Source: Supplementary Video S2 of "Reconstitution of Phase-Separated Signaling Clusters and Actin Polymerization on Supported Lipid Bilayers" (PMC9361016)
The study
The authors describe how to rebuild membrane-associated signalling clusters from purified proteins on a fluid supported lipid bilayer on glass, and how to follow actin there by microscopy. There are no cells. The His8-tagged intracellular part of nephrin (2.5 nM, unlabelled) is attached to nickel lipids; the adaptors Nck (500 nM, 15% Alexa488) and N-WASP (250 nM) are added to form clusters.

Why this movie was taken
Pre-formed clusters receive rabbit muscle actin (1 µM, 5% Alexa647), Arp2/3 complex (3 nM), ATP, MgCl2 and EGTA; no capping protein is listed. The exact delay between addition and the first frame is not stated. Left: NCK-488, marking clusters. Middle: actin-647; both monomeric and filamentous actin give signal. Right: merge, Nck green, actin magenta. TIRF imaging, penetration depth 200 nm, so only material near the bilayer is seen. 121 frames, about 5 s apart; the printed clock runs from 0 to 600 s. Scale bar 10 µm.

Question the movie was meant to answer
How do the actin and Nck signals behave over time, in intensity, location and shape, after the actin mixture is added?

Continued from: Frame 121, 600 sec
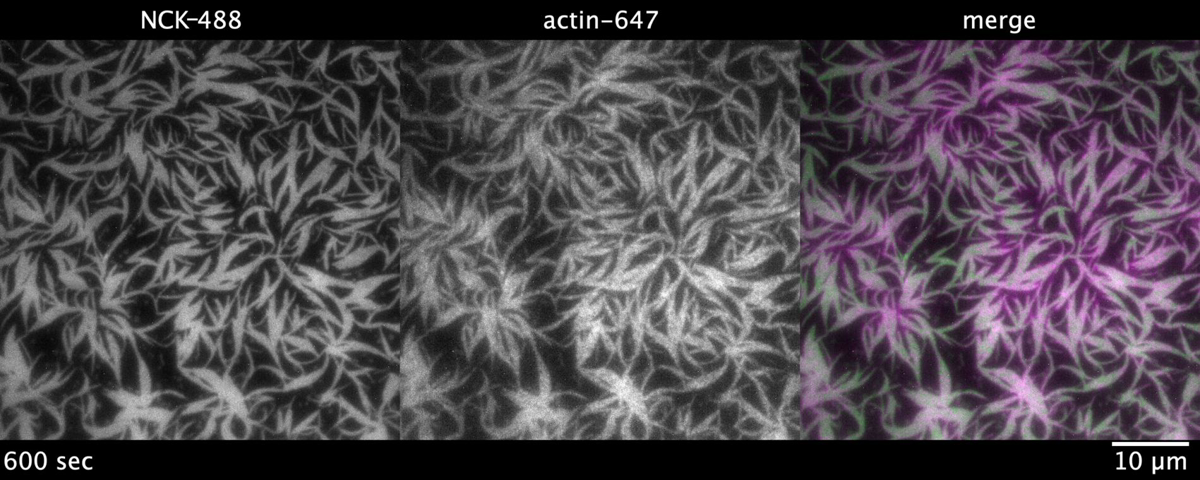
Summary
From other work, multivalent binding condenses nephrin, Nck and N-WASP into fluid membrane clusters, and N-WASP activates Arp2/3 to branch new filaments from existing ones (PMC4238058). At 0 s Nck lies in compact domains with only faint actin over them. For about 30 s actin roughly doubles on all clusters, then asters ignite at two sites. Their fronts advance at nearly 0.2 µm/s at 60 s, and further sites ignite from about 70 s. This sparse, explosive onset fits autocatalytic branching from rare first filaments.

The central aster reaches about 23 µm by 100 s and 26 µm by 120 s, then almost stops by 235 s. Actin over unreached clusters falls by about a third from 60 to 140 s, so monomer depletion probably slows growth. The fall then reverses: actin there rises about threefold by 600 s while the aster cores dim. Wherever networks form, compact Nck domains become fibres that broaden into tapered strands by 235-385 s. Outlying clusters are drawn into threads later, mostly between 235 and 535 s, as they gain actin. By 600 s both layers are nearly static.

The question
The movie answers it clearly for location and shape, partly for intensity. Actin rises from faint cluster-associated signal (0 s) to bright, discrete asters (100 s). Its total then plateaus from about 200 s, but the central core loses roughly a third of its signal while outlying scaffold slowly fills. Nck changes from compact domains to fine fibres within asters (100 s), then tapered strands across nearly the whole field (385, 600 s). It dims where domains are remodelled, becoming more even. The two signals largely share strands. Their ratio differs strongly at 140 s, with aster cores actin-rich and outlying clusters Nck-rich, but much less by 600 s. Bleaching, focus drift, display clipping of the brightest strands and TIRF depth limit intensity readings. The study's other movie, of nephrin-Nck clusters shown without labelled actin, has fusion into larger irregular domains over about 20 min but no threads. That supports a role for actin in the thread-like change, but it is not a matched control, and none lacks Arp2/3 alone.

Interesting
1. Few clusters ignite, though all look alike at first. Rare first filaments may be the bottleneck; an earlier reconstitution found random lags unrelated to cluster size or density (PMC4238058). Sparse ignition is clear, the cause moderately sure. Adding short preformed filaments should multiply sites, and varying Arp2/3 should separate initiation from branching.

2. Clusters outside the asters become pointed, then threadlike, with no motor listed, while their actin rises slowly from a low level. Scaffold may wet sparse filaments, as Nck and N-WASP condensates do elsewhere (PMC6624021). The reshaping is clear, the mechanism moderately sure. Single-filament imaging, filament-binding-deficient N-WASP and a matched actin-free control would test it, while photobleaching recovery would show whether Nck remains fluid.

3. Early asters win most of the actin at first, but the periphery later catches up in part: the area they fill holds about 90% of the signal at 110 s and 75% at the end. Depletion is therefore probably local or temporary, with later supply from solution or from filament turnover. The redistribution is clear, its source unsure, since bleaching and material above the TIRF layer also dim the cores. Adding fresh monomer late, in a second dye, would show where new subunits enter.

